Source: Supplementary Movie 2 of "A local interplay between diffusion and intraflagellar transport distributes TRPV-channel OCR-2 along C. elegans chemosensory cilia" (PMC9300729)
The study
The authors image a sensory membrane protein, the TRPV calcium channel OCR-2, in the phasmid chemosensory cilia in the tail of living C. elegans, and ask how it moves and is distributed along the cilium. Candidate modes are motor-driven intraflagellar transport and diffusion in the membrane.

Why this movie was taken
It provides example single-molecule recordings behind the kymographs of a main figure. Young adult hermaphrodites carrying endogenously labelled OCR-2::EGFP were immobilised with levamisole on agarose and filmed by laser wide-field epifluorescence. The EGFP was gently bleached beforehand so that individual molecules could be seen; spots can also vanish by bleaching during filming. Single grey channel: bright spots are OCR-2::EGFP. The supplement calls it a collage of example sequences; the two frames available each show one panel, so clips may be joined in time (unsure). Exposure 100 ms, 10 frames per second; printed clock 0.0 to 41.7 s. Scale bar 1 µm. Ciliary segments and the base-to-tip direction are not labelled in these frames.

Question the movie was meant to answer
How do individual OCR-2 molecules behave over time, and does this differ between molecules or positions?

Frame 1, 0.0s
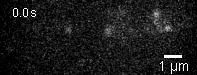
The phasmid neurons, PHA and PHB, detect chemicals through cilia in the worm's tail, and OCR-2 sits in the ciliary membrane as part of their signalling machinery. In other work OCR-2 partners with OSM-9, and TRPV channels assemble as tetramers, so one spot need not be one subunit. The cilium makes no protein of its own: channels must enter from the dendrite through the transition zone at the base. Kinesin-II and OSM-3 then drive intraflagellar transport trains tipward along axonemal microtubules, and dynein brings them back. A channel that lets go of a train can diffuse in the membrane or be held in place. The experiment asks which of these each molecule does, and where: transport should give steady runs near a micrometre per second, diffusion random back-and-forth steps, and confinement little net displacement.

At this moment bleaching has left few OCR-2::EGFP signals. Two faint, separate spots lie about 2 µm apart, and a brighter group lies roughly 3 µm farther along, with two main spots about 1 µm apart. That group could be several channels in one cilium or in neighbouring cilia. A single exposure cannot show whether any of them is moving, and base and tip remain unassigned.

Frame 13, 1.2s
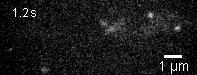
One OCR-2 carrier is already running toward the smeared channel group, while the brighter pair farther along behaves less predictably. The most distant faint OCR-2::EGFP spot can be followed, dimming and recovering on one steady line, for about 1.9 µm until it reaches the edge of the smeared group at 1.2 s. It averages 1.6 µm/s without visible reversal, which favours motor transport over diffusion. In other work OCR-2 vesicles in these dendrites average 2.0 µm/s (PMC11970479), so this is probably a dendritic vesicle nearing the ciliary base, though no marker confirms it.

The brighter pair separates in opposite directions. One spot shifts about 0.4 µm toward the smeared group between 0.4 and 1.2 s, mostly by 0.8 s. The other lingers within about 0.2 µm until roughly 0.6 s, then moves about 0.7 µm the other way at just over 1 µm/s. That pause and run would suit an intraflagellar transport motor, but so short a run could also be diffusion.

The smeared group changes shape from frame to frame, as channels diffusing during an exposure would. A new spot appears by 0.8 s off this line, perhaps in another dendrite, and drifts about 0.3 µm.

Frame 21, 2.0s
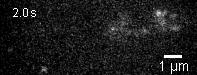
OCR-2 channels here switch between holding still and moving, and not in step with one another. One bright OCR-2::EGFP spot stays within about 0.1 µm from 1.2 to 1.7 s, as if tethered or trapped. It then moves about 0.5 µm away from the smeared group by 2.0 s in successive small steps of one sign, averaging 1.6 µm/s, with a weaker lobe beside it at the end. That is compatible with being picked up by a motor, but after only three steps a freed channel diffusing is as likely.

The other bright spot reverses, moving back roughly 0.2 µm by 1.6–1.7 s, then dims and spreads. This weakens the earlier reading of its run as motor transport: diffusion explains the turn more simply, though a switch of motor could too.

The carrier that reached the smeared group at 1.2 s is still distinct on its edge until 1.5 s. After that only a weak trace continues along that side, about 1.1 µm in all by 2.0 s, so it may slide along the periciliary membrane instead of stopping at first contact. The rest of the group condenses at 1.5 s, then spreads over about 1 µm, consistent with several mobile channels. The off-line spot flickers but returns close to its starting point, so its drift was probably confined wandering.

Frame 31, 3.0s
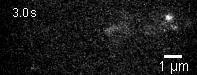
One OCR-2 channel keeps moving away from the smeared group but slows down, as a mobile molecule running into resistance or losing its motor would. The bright OCR-2::EGFP signal, two-lobed at 2.0 s, condenses into one spot by 2.2–2.3 s and covers about 0.4 µm in that time, near 1.3 µm/s. It then advances only about 0.2 µm by 3.0 s, around 0.3 µm/s. Kinesin-II trains start slowly near the ciliary base in other work and speed up afterwards, the opposite of this sequence, so a short motor-driven burst or diffusion in a confined patch fits better than slow train departure.

The nearby fainter channels stay dispersed and flickering, consistent with mobile molecules blurring within each exposure. Beside the smeared group a weak signal becomes recognisable from about 2.1 s, where the weak trace of the arriving carrier was heading, perhaps cargo held at the end of that dendrite. The off-line channel wanders within about 0.2 µm, blurs by 2.5 s and is lost by 2.7 s. Bleaching or defocus could explain that; the faint speck 0.6 µm away at 3.0 s cannot be linked to it with confidence.

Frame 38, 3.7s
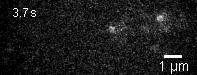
The OCR-2 channel that had been moving away from the smeared group turns around, so its outward run now looks less like committed transport. Its compact OCR-2::EGFP spot drifts only about 0.1 µm farther until 3.2 s. It then returns about 0.5 µm toward the smeared group by 3.7 s, covering roughly half of that by 3.4 s. The return averages about 1 µm/s, slower than reported dynein-driven trains at about 1.7 µm/s (PMC5331336), and it is brief and uneven; membrane diffusion explains both directions more simply.

In the smeared group, one channel apparently becomes less mobile: a compact spot emerges at 3.6 s and holds within about 0.1 µm at 3.7 s. It may be briefly trapped, though two frames cannot establish that.

Fainter signals come and go in two roughly parallel rows about 0.7 µm apart, the bright channel lying in one and the smeared group in the other. These may be the neighbouring PHA and PHB cilia, or opposite sides of one wider membrane compartment.

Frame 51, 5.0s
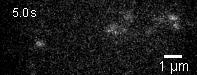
One OCR-2::EGFP particle now makes a sustained directed run, in contrast to the channels loitering ahead of it. Faint at 4.1 s, well away from both groups, it stays compact, does not visibly reverse and travels about 1.3 µm toward the smeared group by 5.0 s. Averaging roughly 1.4 µm/s, it is better explained by motor transport than by diffusion. If this stretch is dendrite, it is probably a vesicle carrying channels to the ciliary base; if cilium, an intraflagellar transport train. Base and tip are still unassigned.

The compact channel in the smeared group holds within about 0.15 µm from 3.6 to 4.4 s, strengthening the case for brief trapping, before its signal weakens and spreads by 5.0 s. The bright channel also lingers, within roughly 0.2 µm until 4.4 s, when a second spot appears 0.5 µm away. Both are lost by 4.6 s, through bleaching or renewed mobility, so the pair at 5.0 s may be different molecules.

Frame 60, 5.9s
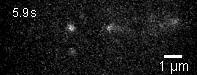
Two OCR-2::EGFP particles now run the same way along separate, roughly parallel tracks, probably carriers in the PHA and PHB dendrites bringing channels to the cilia. The earlier one covers about 2 µm without visible reversal, averaging 2.2 µm/s, fastest before 5.6 s. The second, faint at first, starts about 1.3 µm to its side, accelerates after 5.4 s and averages nearly 3 µm/s from 5.2 s. In other work OCR-2 vesicles in phasmid dendrites average 2.0 µm/s (PMC11970479), whereas retrograde intraflagellar trains run at about 1.7 µm/s (PMC5331336), so vesicles fit better, though speed alone does not exclude trains. Dynein would carry such vesicles, because dendritic microtubules there point their minus ends toward the cilium. If so, the ciliary base lies ahead of them and the tips beyond, though no marker confirms this.

Ahead, one channel signal stays within about 0.1 µm from 5.2 to 5.9 s, beside a diffuse haze of mobile channels, perhaps trapped near the ciliary entrance. The far pair merges by 5.4 s, lingers within 0.2 µm, then dims sharply at 5.9 s, through bleaching or renewed mobility.

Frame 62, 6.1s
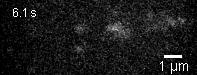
The two OCR-2 carriers keep running side by side toward the waiting channels, which strengthens the case for motor-driven delivery, probably in the two dendrites. The brighter one advances about 0.5 µm in 0.2 s (roughly 2.5 µm/s) and its neighbour about 0.4 µm (roughly 2 µm/s), neither reversing. The brighter carrier loses much of its OCR-2::EGFP signal in one step at 6.0 s yet stays visible. Bleaching of some of several EGFPs would fit cargo holding more than one subunit, but defocus is also possible because the spot broadens.

Ahead, the channel that had been nearly still no longer stands out: its signal stretches at 6.0 s and becomes a haze over 1 µm long by 6.1 s, as though it was released into the mobile pool or joined by other channels. The carriers are still more than 1 µm short of it, so they did not supply this signal. The far signal recovers about 0.3 µm farther on, then appears as two spots 0.5 µm apart, making mobility likelier than bleaching for its dimming at 5.9 s.

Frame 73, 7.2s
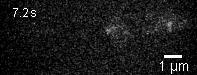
The two OCR-2 carriers reach the waiting channels and behave differently there: one slows but stays visible along the group's edge, while the other is lost among the waiting signals. From 6.1 to 6.8 s both cover about 1.5 µm without reversing, at just over 2 µm/s, while their tracks converge slightly. At 6.8 s they flank the channel group on either side. One then continues along its own flank for about 0.4 µm until 7.1 s, at roughly 1.3 µm/s, before dimming sharply at 7.2 s. The other is last distinct at 6.9 s. Cargo spreading into membrane near the ciliary base would explain its loss, but bleaching or defocus could too, and fusion itself is not resolved.

The carrier that dimmed at 6.0 s brightens again by 6.3 s to about two-thirds of its earlier OCR-2::EGFP signal, so at least part of that drop was defocus or blinking, and it does not count subunits.

Within the group, a channel signal re-forms at 6.5 s and stays within about 0.2 µm, probably held near the entrance. More than 3 µm farther on, presumably inside the cilium, the main signal also stays within about 0.2 µm. Its neighbour is still visible at 7.0 s but indistinct at 7.2 s.

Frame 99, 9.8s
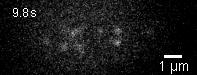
One OCR-2 carrier ends its run and parks beside the near group, linking delivery to local retention. The OCR-2::EGFP spot that had slid along the group's flank is dim at 7.2 s, compact again at 7.3 s, and moves another 0.3 µm to stop by about 7.5 s, some 0.8 µm to the side of the group. It then drifts only about 0.25 µm by 9.7 s. The one-frame dimming leaves a small chance of mistaken identity. A weaker signal occupied this same place from about 2.1 to 5.2 s, after the first carrier arrived on a similar path, so it is probably where this dendrite's cargo is delivered near the ciliary base.

The near group alternates between spots and haze, as expected of mobile channels. Farther on, presumably in the cilium, the main signal holds within about 0.1 µm from 7.5 to 8.4 s, then moves about 0.7 µm away from the base by 9.5 s with pauses. At roughly 0.6 µm/s this could be halting transport or diffusion.

By 9.8 s every signal and the illuminated field have changed together, so this is almost certainly a new clip, not channels moving. About six spots now form two rows roughly 0.7 µm apart, perhaps paired cilia; earlier positional assignments no longer apply.

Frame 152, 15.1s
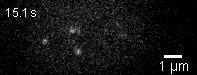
Several OCR-2 channels in this clip stay in small territories for seconds, yet one makes a fast run into such a territory. Between 10.4 and 10.9 s an OCR-2::EGFP spot travels about 0.85 µm toward the group farther along, from its outer side, at roughly 1.7 µm/s without reversal. It then lingers within about 0.2 µm of its end point for most of the next second. The speed matches retrograde, dynein-driven trains in these cilia (PMC5331336), though the run is short and no marker shows that it heads for the base.

Other signals hardly travel. The isolated spot wanders within about 0.5 µm but ends only about 0.1 µm from its start after 5.3 s; at 1 µm/s, a channel riding a train would have covered some 5 µm. The outer spot of the neighbouring pair is similarly localised, mostly within 0.3 µm. Its partner signal stretches and recondenses over about 0.5 µm, as expected of one or more channels diffusing in a larger patch. Replacement by new molecules could mimic retention.

The group farther along repeatedly rearranges, weakens by 14.2 s and is barely detectable at 15.1 s. Bleaching, escape or defocus could explain this, so the three remaining spots need not mark a privileged retention site.

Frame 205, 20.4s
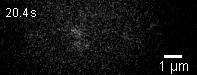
OCR-2 retention in this clip lasts for seconds but is not permanent. The outer spot of the pair stays within about 0.2 µm until 17.3 s, then shifts roughly 0.6 µm away from its partner by 19.5 s while weakening. At about 0.25 µm/s this is slow for reported intraflagellar transport, so diffusion out of its patch fits better, though replacement by another channel is possible. It is no longer distinct at 20.4 s.

Its partner stays within roughly 0.3–0.4 µm, then spreads over about 0.6 µm by 19.5 s. The isolated OCR-2::EGFP spot stays within about 0.3 µm until 19.4 s, longer than any train pause would need, so it was probably held in the membrane near one place. From then to 20.4 s it broadens and shifts about 0.4 µm along the row, toward the group farther along, so retention there seems to be ending. Both signals are hazes at 20.4 s, which mobility, exchange of channels or defocus could produce.

Farther along, two signals appear by 15.4 s. The outer moves about 0.5 µm by 15.8 s, lingers within about 0.2 µm until 17.3 s, and is last seen near 17.7 s about 0.3 µm farther out. The earlier fading there was therefore not complete depletion by bleaching.

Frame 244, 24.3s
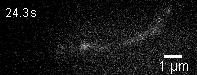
An OCR-2 channel (or small cluster) now appears to switch from loitering to motor transport, the best case yet for intraflagellar transport. The isolated signal that had begun to shift sharpens into a compact OCR-2::EGFP spot by 21.0 s and creeps at 0.4–0.5 µm/s until about 21.7 s. It then runs about 1.5 µm by 23.0 s at 1.2 µm/s, without visible reversal. In other work entering trains cross the transition zone at about 0.4 µm/s and speed up steeply after roughly 1.1 µm (PMC11970479). This signal accelerates about 0.9 µm from where it had waited, so it was probably held at the ciliary base, crossed the transition zone and then ran tipward, though no marker confirms it.

From 23.1 to 23.6 s it slows to a few tenths of a micrometre per second and dims. It is visible again at 23.8–23.9 s about 0.3 µm farther on, so it paused or briefly left focus instead of ending its run, before fading by 24.2 s.

Signal in the neighbouring row stays within about 0.4 µm, recondensing at 23.6 s, so its channels remain confined while this one travels.

At 24.3 s a new clip begins: many channels outline a curved cilium over 5 µm, with one local concentration. This is not a sudden influx, and the new orientation is unassigned.

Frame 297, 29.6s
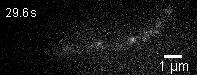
OCR-2 in this cilium switches from lingering to a sustained run. The brightest OCR-2::EGFP concentration lies near the cilium's diffuse end until about 24.7 s, and a compact spot is seen about 0.6 µm farther along by 25.1–25.2 s. Signal then stays within roughly 0.25 µm of one place until 27.7 s, slips back about 0.35 µm by 28.1 s, and runs about 2.1 µm by 29.6 s. The run holds a near-steady 1.3–1.5 µm/s with no visible reversal, as expected of intraflagellar transport, so a retained channel probably boarded a train. Weaker signals lie behind it before the run, so the runner could instead be a later arrival.

At 29.6 s a second, weaker signal lies where the first had paused, perhaps another channel retained there.

The distant end signal persists within about 0.15 µm, so the cilium itself is not sliding; channels could be held there or turning over. That end is the probable tip: phasmid cilia commonly bend over their last 1–2 µm (PMC5331336), as this one does, and the run leaves the diffuse end. A missing base marker leaves this unconfirmed.

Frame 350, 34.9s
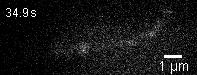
OCR-2 channels run along one stretch of this cilium and stall at its far end, so mobility looks linked to position. The leading OCR-2::EGFP signal slows and stops advancing about 0.4 µm farther on at 30.1 s, while bright signal spreads over the next micrometre toward the presumed tip until 30.5 s. From 30.8 to 33.1 s a compact spot holds within about 0.15 µm at the stopping place, either the runner released from its train or another channel retained there. It then drifts about 0.4 µm baseward by 34.9 s, slowly enough for diffusion.

A second channel repeats the run. A signal lingers near the diffuse end until about 31.7 s, and by 32.0 s a compact spot about 0.5 µm ahead begins a steady run of 2.1 µm to 33.9 s at 1.1 µm/s, without visible reversal. This is intraflagellar transport in all but proof, although the link to the lingering signal spans two dim frames. It shows no clear acceleration, so it does not by itself reveal a kinesin-II to OSM-3 handover. At 34.0 s it reaches the retained channel and the two cannot be told apart.

Another signal is found near the diffuse end from about 33.7 to 34.9 s. Channels leaving that end one after another make it the likely base.

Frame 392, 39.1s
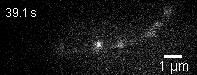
OCR-2 behaviour still differs along this cilium, and one retained channel can be followed between two resting places. The OCR-2::EGFP signal in mid-cilium drifts slightly baseward until 35.8 s, shifts about 0.55 µm farther baseward by 36.6 s at roughly 0.7 µm/s, then stays within about 0.15 µm until 39.1 s. Slow, interrupted displacement of this kind fits a channel diffusing between places where it is held better than steady dynein transport, though turnover of molecules could mimic retention.

Signal near the base returns to within about 0.2 µm of one place until 36.4 s, then lies slightly tipward. From 38.4 s a compact spot moves about 0.65 µm tipward in 0.7 s, brightening as it goes and never reversing, to rest by 39.1 s. The speed, about 1 µm/s over successive frames, suits a waiting channel that boards a train, but the run is short.

Closer to the presumed tip, a separate compact spot appears abruptly at about 37.5 s, holds within 0.1 µm for roughly a second about 0.7 µm baseward of the main concentration, and is lost by 38.5 s, while dimmer signal persists along the curve. It was probably one channel briefly held among mobile ones. By 39.1 s signal there forms two patches.

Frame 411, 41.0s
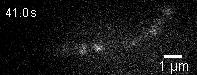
An OCR-2 channel leaves mid-cilium and travels baseward, the clearest movement in that direction in this clip. The OCR-2::EGFP signal that had held there dims at 39.4 s and moves about 1.1 µm toward the presumed base by 40.1 s, with no visible reversal. It averages 1.3 µm/s and reaches about 1.8 µm/s between 39.4 and 39.7 s, close to the 1.7 µm/s of retrograde trains in other work (PMC5331336). Dynein transport fits, but it is dim at the start and the run is short, so diffusion is not excluded.

The bright signal near the base stays put until 39.5 s, then weakens and slips back about 0.25 µm, so the incoming channel and this one form a pair about 0.7 µm apart at 39.7 s. They come together by 40.1 s, and one signal stays within about 0.1 µm there until 41.0 s. The pair therefore reflects an arrival from farther out, not one spot splitting.

Closer to the base, a weaker signal shifts about 0.6 µm tipward between 40.4 and 41.0 s, roughly 1 µm/s, advancing in most frames. Kinesin-driven transport fits, though diffusion cannot be excluded. Nearer the presumed tip, channels remain spread along the curve, with a shifting concentration but no clear directed run.

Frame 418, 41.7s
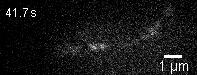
Two or more OCR-2 channels near the presumed base meet in a small stretch of ciliary membrane and then come apart. The weaker OCR-2::EGFP signal that had been approaching tipward fades at 41.1 s, within about 0.8 µm of the main signal, and cannot be followed farther. The main signal extends baseward at 41.2–41.3 s, then becomes about half as bright again and compact by 41.4 s, its centre about 0.2 µm baseward of its starting place. That would fit the newcomer arriving beside it, though channels already overlapping there could also brighten by coming into focus. By 41.6 s it is a streak nearly 1 µm long, and at 41.7 s two spots lie about 0.45 µm apart.

Meeting and separating within a micrometre fits diffusion in a shared territory, so a channel that arrives by transport may be released there. A single separation at the end of the recording cannot establish a barrier.

Nearer the presumed tip, the main concentration stays within about 0.2 µm while dim signal continues along the curve, as expected of a mobile population with local retention or turnover. No channel makes a clear directed run there.

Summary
OCR-2 channels, made in the phasmid neurons' cell bodies, must travel down the dendrite, enter the cilium at its base and spread along its membrane by intraflagellar transport, diffusion or both. In the first clip (0.0–9.7 s), three particles run toward a waiting channel group, at 0.0–1.2 s (1.6 µm/s) and, side by side, from 4.1 and 5.2 s to 6.8 s (roughly 1.4–3 µm/s). They are probably dendritic carriers reaching the ciliary base; one slows, parks beside the group by 7.5 s and stays until the clip ends. In the second clip (9.8–24.2 s), several signals stay within 0.2–0.5 µm for seconds. One spot runs inward at about 1.7 µm/s (10.4–10.9 s), and a long-retained signal leaves at 0.4–0.5 µm/s, then accelerates to 1.2 µm/s (20–23 s). In the third (24.3–41.7 s), channels outline a curved cilium. Two run about 2 µm away from the presumed base (28.1–29.7 and 32.0–33.9 s), one moves 1.1 µm baseward (39.3–40.1 s), and others linger, while signals toward the presumed tip spread without a clear directed run.

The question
Largely answered in kind, not in proportion. Individual OCR-2 signals mix directed runs, diffusion-like wandering and temporary confinement, and some switch between them. The best candidates for intraflagellar transport are 20.4–23.0, 28.1–29.7 and 32.0–33.9 s outward, with shorter inward candidates at 10.4–10.9 and 39.3–40.1 s. Confinement shows at 9.8–19.4 s and, after delivery, at 7.5–9.7 s. Behaviour clearly differs between signals, and position probably matters: fast carriers before the presumed base, slow departure and then faster runs leaving it, stalling in mid-cilium, and mobile or retained channels toward the tip. Base and tip are unmarked, clips are joined, and bleaching, replacement and crowding break tracks, so single-molecule identity and the share of each mode remain unresolved.

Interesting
1. Two carriers travel in parallel at over 2 µm/s (5.2–6.8 s), near the 2.0 µm/s reported for OCR-2 dendritic vesicles (PMC11970479). One then parks for two seconds where a weaker signal had sat after the first carrier. Directed transport is fairly certain, vesicle identity moderately so; one carrier's dimming at 6.0 s partly recovers, so it says little about cargo number. Two-colour imaging with vesicle and transition-zone markers, and dynein disruption, would test this.

2. A signal waits for nearly 10 s, creeps at 0.4–0.5 µm/s, then accelerates to 1.2 µm/s (19.5–23.0 s), the profile reported for trains crossing the transition zone (PMC11970479). Confidence is moderate for this run. The two runs in the third clip keep a near-steady 1.1–1.5 µm/s and show no handover. Imaging OCR-2 with labelled OSM-3, and in kinesin mutants, would show which motors set these speeds.

3. A channel held in mid-cilium for over 2 s moves 1.1 µm baseward at up to 1.8 µm/s and joins a signal near the presumed base (39.3–40.1 s), where signals later separate by about 0.45 µm (41.7 s). Channels may board retrograde trains and be released into shared membrane territories. Confidence is moderate for the movement, low for the motor or for any barrier. Longer tracks with photostable tags, with and without IFT-dynein or transition-zone function, could decide.

